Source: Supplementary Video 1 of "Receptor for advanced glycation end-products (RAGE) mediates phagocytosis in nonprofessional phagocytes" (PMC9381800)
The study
The authors incubate spores of the budding yeast Saccharomyces cerevisiae (about 3 µm across) with cultured mammalian cells that are not professional phagocytes, and ask how such cells deal with large particles and which receptors, if any, are involved. One candidate is RAGE (receptor for advanced glycation end-products), a receptor that binds several kinds of ligand.

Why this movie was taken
To follow a tagged receptor in living cells in the presence of spores. HEK293T cells (human, epithelial-type line) transiently express RAGE fused to GFP (green). They were preincubated with LysoTracker Red, an acidotropic dye used to mark lysosomes (red). The medium was then replaced with medium containing unlabelled spores, and filming began after 20 min of incubation. The four panels appear to be, left to right, transmitted light, RAGE-GFP, LysoTracker and the merge; they are not labelled. Images were taken at 1-min intervals; the file has 18 frames. No clock or scale bar is visible in the frames checked.

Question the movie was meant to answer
Where is RAGE-GFP over time relative to the spores and to the LysoTracker-stained compartments, and does the position of any spore relative to the cell change?

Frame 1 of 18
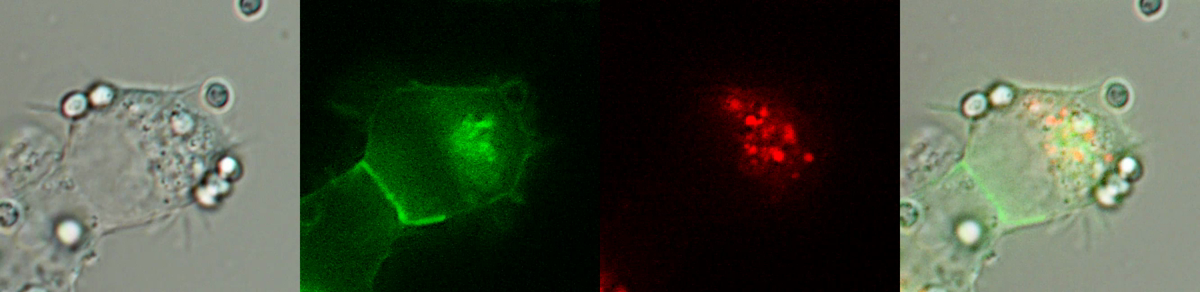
A HEK293T cell, not a professional phagocyte, is meeting yeast spores about 3 µm across, far larger than the cargo of ordinary endocytic vesicles. RAGE is a single-pass membrane receptor made in the ER, passed through the Golgi and delivered to the surface. If it helps capture spores, it might gather where the membrane touches them and follow them inward; an internalised spore would then be expected to meet acidic late endosomes and lysosomes, which LysoTracker marks.

After 20 min with spores, RAGE-GFP is strongest along the border with the neighbouring cell. Two apposed membranes probably add to that signal, since the neighbour also expresses the construct, and in HEK cells RAGE is enriched where two expressing cells touch and strengthens their adhesion [PMC3903589]. The free surface and its fine protrusions carry much less. A bright internal pool beside the smooth, probably nuclear region is likely Golgi and endosomal receptor, and it lies among the LysoTracker-positive vesicles without matching them one for one.

Several spores sit at the cell margin, singly or clustered. The cell has already wrapped the one at the far corner: a thin RAGE-GFP line runs all the way round it in this plane, though it still bulges beyond the main outline. The line is weak, so the membrane surrounds the spore without marked receptor enrichment. A bright, out-of-focus round body within the outline, above the juxtanuclear pool, matches the other out-of-focus spores in size and brightness, so another spore may already lie on, under or inside the cell.

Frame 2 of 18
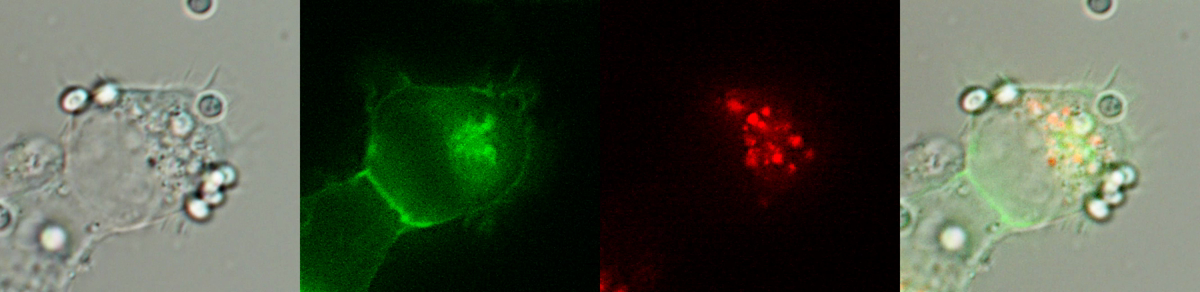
The cell is actively remodelling its surface around the attached spores, but no spore has clearly been taken in. The spore at the far corner sits about half a spore diameter closer to the cell body. The faint RAGE-GFP contour around it moves with it, supporting close membrane contact, and thin RAGE-positive protrusions now stand out beside it. Actin-driven protrusions could hold or pull the spore, but the cell outline has also become rounder and the clustered spores have shifted along the margin, so the cell edge may simply be carrying its spores. An unattached spore moved farther, presumably drifting in the medium.

RAGE remains concentrated at the neighbour contact, whose bright stretch has changed shape as the cell rounds, and in the juxtanuclear pool. LysoTracker-positive vesicles have rearranged within the same region, as expected of motile late endosomes and lysosomes, and none has formed a collar around the corner spore. This argues against its being in an acidified compartment yet.

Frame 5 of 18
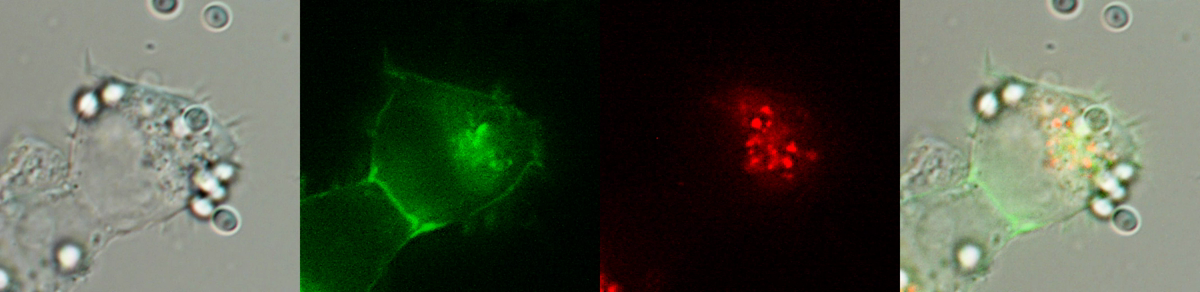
The HEK293T cell now appears to be engulfing the corner spore. Most of its inward movement, about half a spore diameter, came in the first minute, and it then stayed almost in place beside the juxtanuclear RAGE pool. The RAGE-lined cell edge did not retreat with it and now runs outside the spore, which weakens the earlier idea that the edge was simply carrying it.

A faint RAGE-GFP contour still surrounds the spore, now as a rim around a dark disc within the cell's signal. A short RAGE-bright strip stood on its outer side during the inward step, then faded; it may have been an actin-driven membrane fold closing over the spore, or just a passing ruffle. A spore lying in a deep pocket still open to the medium could look the same.

LysoTracker-positive vesicles keep shuffling nearby without forming a ring, so there is no sign of acidification. The other attached spores remain at the margin, so uptake appears local, and another spore has newly arrived beside the cluster.

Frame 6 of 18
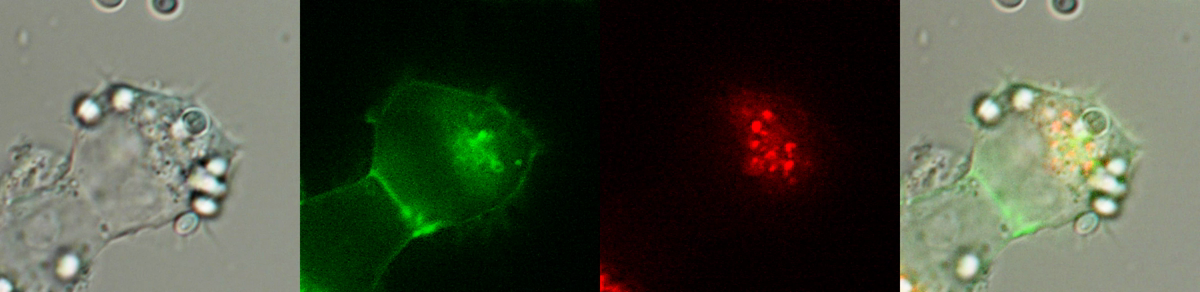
The HEK293T cell keeps the corner spore where it was, next to the juxtanuclear pool and inside the cell outline, while it remodels the opposite part of its free edge. There, the tall RAGE-lined protrusion beside a pair of attached spores has pulled back. Only a thin fold remains, bridging the outer side between the two spores, which have moved slightly apart. Loss of actin support would explain such a quick retraction. Neither spore has clearly moved inward, so this looks like surface exploration or retraction, not uptake.

The corner spore still appears as a dark disc within the RAGE-GFP signal, with at most a faint rim and no LysoTracker collar, so there is still no evidence of fusion with acidic compartments. The internal RAGE pool looks more granular and LysoTracker-positive vesicles have rearranged, consistent with continuing endosomal traffic. The newcomer beside the cluster seems to have tilted and shifted along the margin in the same direction as the free spores, probably because it is loosely held and pushed by the medium.

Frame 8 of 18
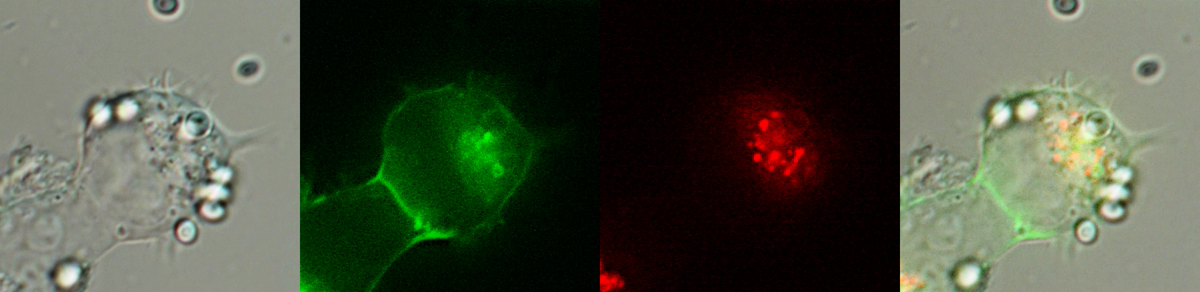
The HEK293T cell keeps the corner spore in place inside a thin RAGE-GFP rim, which now runs very close to the cell edge on the spore's outer side. A very faint LysoTracker contour outlines the same dark disc. It would fit a RAGE-bearing vacuole that is beginning to acidify through its own proton pumps or by exchange with endosomes, but it is no stronger than over the previous two minutes, so no onset of acidification can be timed here. The line is close to background, and dye in the cytoplasm pressed around the spore, or GFP bleed-through, could produce it; an open pocket is therefore not excluded.

No bright LysoTracker-positive vesicle has docked on the spore. Toward the clustered spores, two of them are joined by an elongated signal, either a tubule or vesicles lined up, possibly along a microtubule. At the border of the juxtanuclear pool, one RAGE-positive vesicle now shows a clear hollow profile.

The cell has rounded further, bringing the pair on the opposite edge closer together. The inner spore of that pair now lies just within the cell outline, without a RAGE contour of its own, so the cell may be folding beneath or over it. A thin protrusion lengthens beyond the corner spore.

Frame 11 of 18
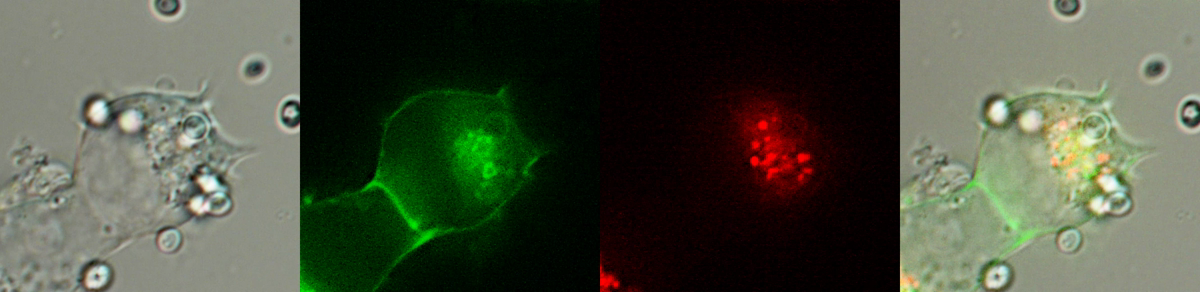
The HEK293T cell is holding the corner spore in a stable, membrane-lined site while its free edge draws into two pointed corners, probably actin-driven. The concave stretch between them comes to lie directly against the spore's outer side, so only a very thin layer of cytoplasm, or none that can be resolved, separates the spore's membrane from the surface. The thin RAGE-GFP rim persists, though uneven from minute to minute. The faint LysoTracker contour is also still there but has not brightened, and no LysoTracker-positive vesicle has collared the spore. A sealed, weakly acidified vacuole remains possible, but persistence alone does not show it.

The inner spore of the pair on the opposite edge has moved farther inside the cell outline, by about a third of its diameter, and has lost its sharp dark border. It is therefore changing height as well as position, and no RAGE rim surrounds it in this plane. It may be riding over the rounding cell, sliding beneath it or being taken up.

Within the juxtanuclear pool, the hollow RAGE-positive vesicle looks slightly larger, at about 1.2 µm. It is less than half a spore's diameter, so it is probably an enlarged endosome or macropinosome with receptor in its limiting membrane. The elongated LysoTracker signal separated into puncta within a minute, making a stable tubule unlikely. The clustered spores pack closer, and the loosely held newcomer slips away from them.

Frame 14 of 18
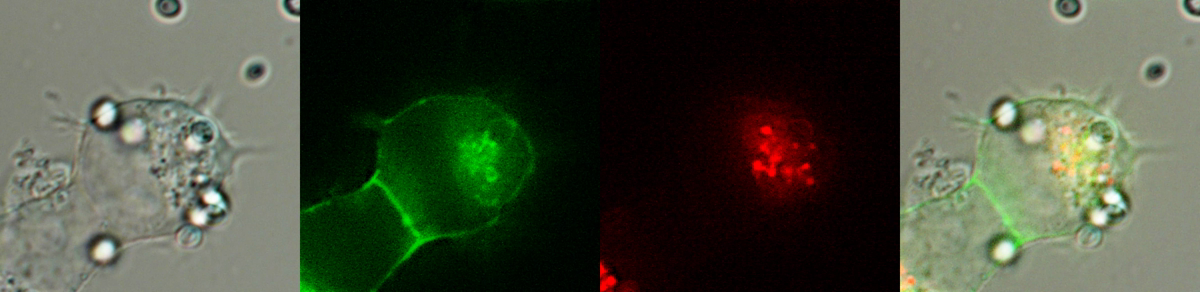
The HEK293T cell still holds the corner spore in a RAGE-lined compartment close beneath its surface. The free edge beyond it lost its pointed corners within two minutes and filled out into a convex arc, leaving thin fibres outside; reduced local protrusion and cortical tension could produce this. The spore shifted by about a third of its diameter as the edge reshaped and stayed as close to it, with the rim and the edge meeting on its outer side. Close apposition of two membranes or a remaining connection to the surface would look alike.

The LysoTracker contour fades in and out and is a nearly complete thin ring at the latest time. The much brighter RAGE border with the neighbour leaves almost no line in that channel, so GFP bleed-through alone is unlikely. A similarly faint line now runs along the free edge near the spore, however, so dye in peripheral cytoplasm can give such contours and acidification is not better supported. One LysoTracker-positive punctum lay against the rim a minute ago and has since moved off, so no lasting docking is seen.

The inner spore of the opposite pair has gone deeper within the outline, to about one and a half spore diameters from the edge, and is now strongly out of focus. The hollow RAGE vesicle persists, and LysoTracker signal now overlaps its lumen, so it may be an acidic late endosome. The loosely held newcomer slid back toward the cluster, and a spore on the neighbour's margin slid up against the contact.

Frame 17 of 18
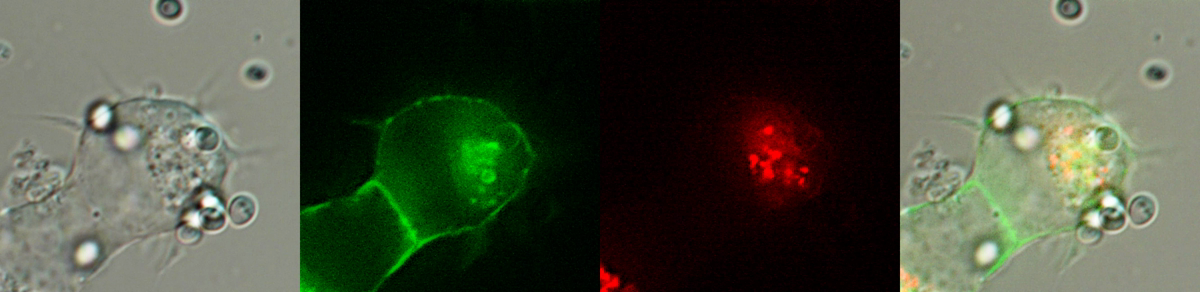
The HEK293T cell keeps the corner spore in a RAGE-bearing compartment just under its surface. The RAGE-GFP rim has become clearer, and on the spore's outer side it merges with the cell edge into a brighter crescent, while the line facing the cytoplasm stays thin. Two membranes lying together would roughly sum their signals, so receptor recruitment is not needed to explain the crescent, and a narrow opening to the medium cannot be excluded. The LysoTracker contour is thin and intermittent, no brighter than before, and the puncta lying nearby did not dock, so weak acidification remains possible but lysosomal fusion is not supported. The spore shifted about a quarter of its diameter in one minute, then stopped; its rim went with it, as expected if its enclosing membrane moved too.

The cell surface stays active: a pointed corner re-forms beyond that spore, and thin RAGE-positive protrusions extend beneath the cluster, probably driven by actin. A free spore drifted in and now rests against the cluster, without visible uptake. The inner spore of the opposite pair has stopped moving deeper and stays out of focus within the outline.

The spore beside the contact moved inward across the neighbour's outline over two minutes, then paused. With no RAGE contour and an out-of-focus profile, it may lie over or under that cell.

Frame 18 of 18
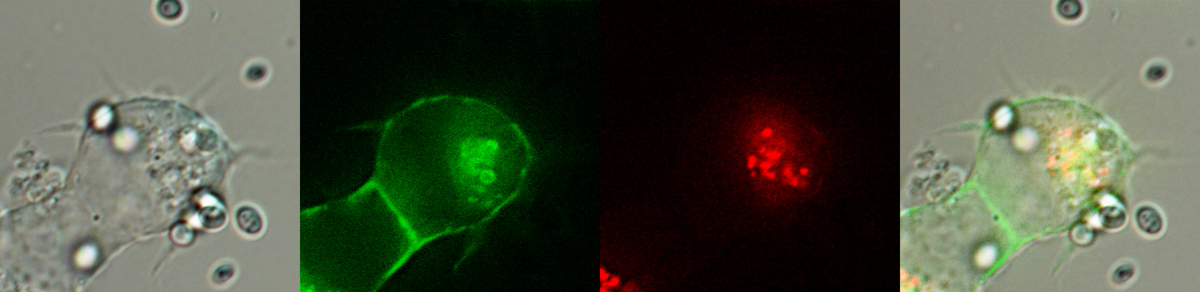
The HEK293T cell still holds the corner spore, but the spore has partly left the imaged plane. In one minute its sharp, bright-bordered profile has become a pale disc at the same place, while the bright out-of-focus body that has lain beside it throughout is unchanged. A dark disc remains in the RAGE-GFP signal, and its rim is weaker but can still be followed around most of the spore. A free spore nearby and the hollow vesicle are as sharp as before, so a local vertical movement of the spore or its compartment explains the change better than a general focus shift. Receptor removal is not needed, and release from the cell is not seen. No LysoTracker collar has formed, so lysosomal fusion remains undemonstrated at the end of the movie.

RAGE persists at the neighbour contact, in the juxtanuclear pool and around the hollow vesicle. The free edge beyond the spore is smoothing again as its corner softens. The inner spore of the opposite pair is still within the outline and out of focus. The spore resting against the cluster has moved away, and another has drifted in below, supporting loose attachment rather than uptake.

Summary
HEK293T cells carry RAGE-GFP at the surface, most strongly at the contact between two cells, and in a juxtanuclear pool that is probably Golgi and endosomes. LysoTracker-positive vesicles share that region without matching the receptor exactly.

At the start (about 20 min of incubation), a spore at the cell corner was already ringed by a thin RAGE line while still bulging from the outline. It then moved toward the juxtanuclear pool by a little over one spore diameter in about 3 min, nearly all of it in the first two. By 4 min of filming the RAGE-lined cell edge ran outside it, as expected if membrane had wrapped and internalised it, probably with actin's help. It stayed close beneath the surface, and from about 14 min its rim and the cell edge formed a brighter crescent where they met. A very faint LysoTracker contour came and went without strengthening. At 17 min the spore partly left focus, with its rim weakened but still visible.

Meanwhile the cell rounded and its protrusions extended and retracted. A second spore, from the pair on the opposite edge, shifted well inside the outline. Most other spores stayed at the margin or were only loosely attached.

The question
The movie answers partly. RAGE-GFP stays mainly at the neighbour contact, plasma membrane and internal pool, without strong recruitment to spores. One spore clearly goes from a wrapped position at the margin (frames 1–2) to inside the outline (frames 3–5) and keeps a RAGE rim to the end. Uptake is therefore likely, but one plane and a rim touching the cell edge cannot exclude a deep pocket with a narrow opening. The LysoTracker ring is thin and intermittent (clearest in frame 14), and a similar faint line appears at the nearby free edge, so acidification is not established. A punctum touched the rim in frame 13 but did not stay, and no bright collar formed, so lysosomal fusion is not shown. One cell without a RAGE-negative control cannot show that RAGE drives uptake; the rim could be ordinary plasma membrane carried inward, and the late crescent could be two membranes lying together.

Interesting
The second spore moved inward mainly between frames 8 and 14, to about one and a half spore diameters from the edge, and lost focus from about frame 10. It lacks a RAGE rim, so it may lie on or beneath the cell. I am confident of the displacement, not of uptake. A bright round body beside the corner spore, present from frame 1, may be yet another out-of-focus spore. Z-stacks with a wall dye added only outside would distinguish these.

A hollow RAGE vesicle, less than half a spore's diameter, is visible from about frame 6 to 18 and grows slightly. From about frame 12 LysoTracker signal overlaps its lumen, which suggests an acidifying endosome or macropinosome, perhaps enlarged by overexpression, although a dye-filled vesicle just above or below could look the same. Dextran uptake, Rab5 and Rab7 markers and lower expression would test this.

The spore compartment shows no lasting lysosome docking for about 15 min after entry. That need not mean a block: for coated beads in MDCK and Caco-2 epithelial cells, acidification followed internalisation by 3–4 min but fusion with endosomes or lysosomes took 74–120 min [PMC2699028]. Longer imaging with LAMP1, a pH-sensitive spore label and bafilomycin, compared with inert beads, would help.

